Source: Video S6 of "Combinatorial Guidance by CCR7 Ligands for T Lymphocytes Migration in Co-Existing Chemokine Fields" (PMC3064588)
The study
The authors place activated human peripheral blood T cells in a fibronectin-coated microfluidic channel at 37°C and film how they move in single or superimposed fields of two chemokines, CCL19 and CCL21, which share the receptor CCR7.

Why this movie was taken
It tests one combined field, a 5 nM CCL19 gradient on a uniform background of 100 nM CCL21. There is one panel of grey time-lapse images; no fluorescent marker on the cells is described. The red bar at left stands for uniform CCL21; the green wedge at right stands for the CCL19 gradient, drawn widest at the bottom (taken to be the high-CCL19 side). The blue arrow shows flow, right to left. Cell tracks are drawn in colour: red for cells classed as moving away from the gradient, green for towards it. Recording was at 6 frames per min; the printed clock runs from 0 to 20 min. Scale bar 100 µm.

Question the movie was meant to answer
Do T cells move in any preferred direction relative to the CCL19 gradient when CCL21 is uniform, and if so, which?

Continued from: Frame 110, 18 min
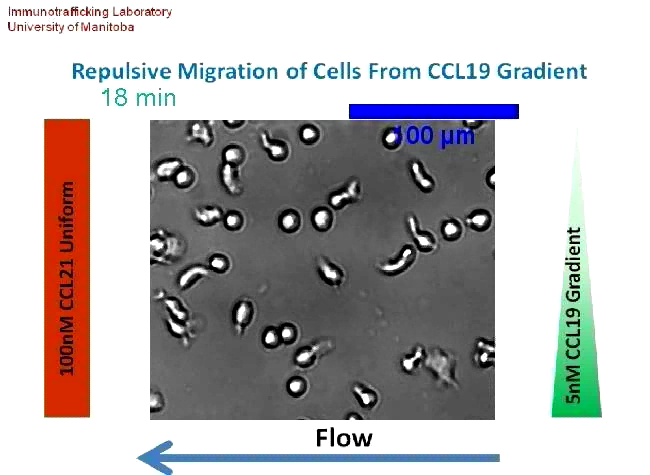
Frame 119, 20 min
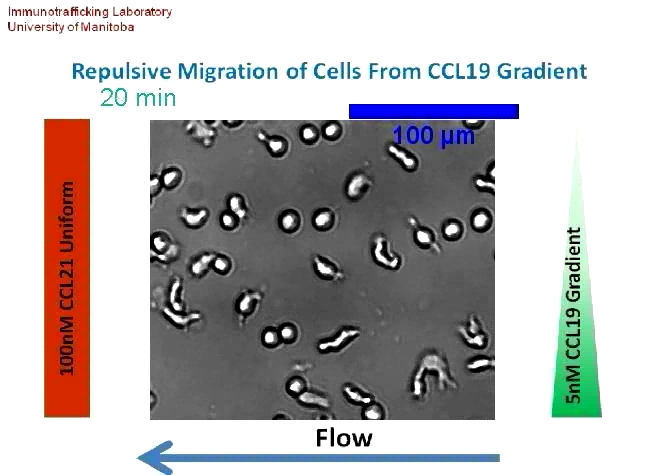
The attached T cells end the recording with several still crawling away from CCL19, two of them working against flow. The lower-central cell turns its flat upstream front into a spindle and gains about 9 µm away while travelling roughly 18 µm upstream. The freed central cell shortens and moves about 9 µm upstream and away. An upper-right cell travels about 15 µm diagonally away and downstream, and the curved right-hand cell shifts about 10 µm, mostly downstream, while bending into an L.

The clearest exception remains the upper-left spindle: flow apparently removes its round companion, yet it crawls about 18 µm toward CCL19 and squeezes along another round cell. An upper round cell slips about 35 µm downstream without polarising, probably held by too few integrin bonds.

Two lower-right cells, separate when the interval began, press together until their outlines join as one arch, another contact that stops both from advancing. Overall, active repulsion is credible as a population bias, but these paths alone cannot prove that CCR7 desensitisation causes it.

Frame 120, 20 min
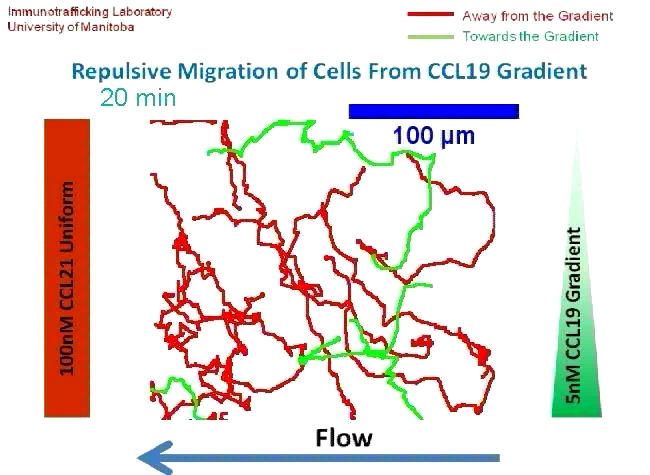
No further cell movement is shown here; the interval replaces the cells with their accumulated paths, which answer the movie's question. Paths classed as away from CCL19 clearly outnumber the few classed as toward it, so repulsion looks like a population bias with a real attracted or unbiased minority. It is a biased, wandering walk: paths bend, loop and tangle, especially in the downstream part of the field, as expected when T cells repeatedly stall, collide and repolarise.

Many central away-classed paths cross the flow over tens of micrometres, often slanting downstream. Shear may shape that slant, but not the cross-flow component. A few long, nearly straight stretches along the flow could be passive slips or tracking switches, so they are weak evidence for steering.

Unequal CCR7 desensitisation, leaving CCL21 signalling stronger on the low-CCL19 side, would fit this bias. The tracks do not measure receptor activity, and without CCL21-only or CCL19-only comparisons here, that remains a hypothesis.

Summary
Activated T cells crawl on fibronectin by integrin grip, probably with actin assembly at the front and myosin contraction at the rear; CCL21 and CCL19 both signal through CCR7. Uniform CCL21 may sustain movement but gives no direction, so a chemokine-guided bias should come from CCL19. At 0 min, polarised and round cells were mixed. Over 0–4 min crawlers headed both ways, with no net drift along the gradient. A weak lean away from CCL19 emerged late in the 4 min interval and became clear at 8–12 min, when central cells crossed the flow toward low CCL19; between 5 and 15 min the tracked population drifted away at about 1 µm/min. After 15 min the drift weakened to about 0.4 µm/min and was no longer distinct from zero, as collisions, stalls and loss of polarity interrupted many paths, although some cells moved away while gaining ground upstream. Cells switched between round and elongated forms, and flow carried off weakly attached ones, notably at 7 min, including the clearest early CCL19-directed crawler. A minority kept moving toward CCL19. The final tracks show a wandering walk biased away from CCL19.

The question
The attached T cells show a preference for moving away from the CCL19 gradient, as a population bias with exceptions. The movie answers the direction fairly well: over 20 min the tracked cells drift away at about 0.7 µm/min (95% range 0.2–1.2), and the authors' tracks show far more paths classed as away than toward. Movement across the flow, at 10–14 min, is the best evidence. Movement against flow (14, 18 and 20 min) rules out passive drag only, because T cells can actively orient to flow, upstream on ICAM-1 and downstream on VCAM-1 (PMC6527389). Companion movies, followed the same way for the same time, show no net drift with the 5 nM CCL19 gradient alone, uniform CCL21 alone, both ligands uniform, or the same gradient over 250 nM CCL21, and drift toward the source in a 100 nM CCL19 gradient. The bias therefore appears to need the CCL19 gradient together with this CCL21 background, though each condition here is a single field with cell turnover. The mechanism is not reported by any frame.

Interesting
1. The bias appeared only after about 4–8 min. CCR7 desensitisation may need time (in T cells CCL19 drives rapid CCR7 internalisation and CCL21 little, PMC13590099), or the gradient may still have been forming. My confidence is low: 5 min stretches of the companion movies also swing by up to about 0.5 µm/min. Testing: image a tracer for the gradient alongside tagged CCR7, and compare normal receptors with internalisation-deficient ones.

2. Several round cells held their places, at least two of them within about 2 µm for the whole 20 min, while neighbours crawled and others washed away. They may be adherent but unresponsive to CCR7 ligands. I am confident they stayed, but unsure why. Testing: stain for CCR7, active integrin and viability after filming, and measure calcium responses to CCL21.

3. One elongated cell seemed to tow a round partner from 3 to 11 min, as far as the low-CCL19 edge of the field, whereas a different spindle at 12–14 min stretched a strand to a round pair that did not move, until the strand gave way. Whether a contact drags the neighbour or holds the crawler back may depend on how firmly the neighbour grips, and either would blunt chemotaxis. I have moderate confidence in towing. Testing: label membranes to identify the strands, lower cell density, or block cell–cell adhesion (for example LFA-1–ICAM-1), then compare directional bias.

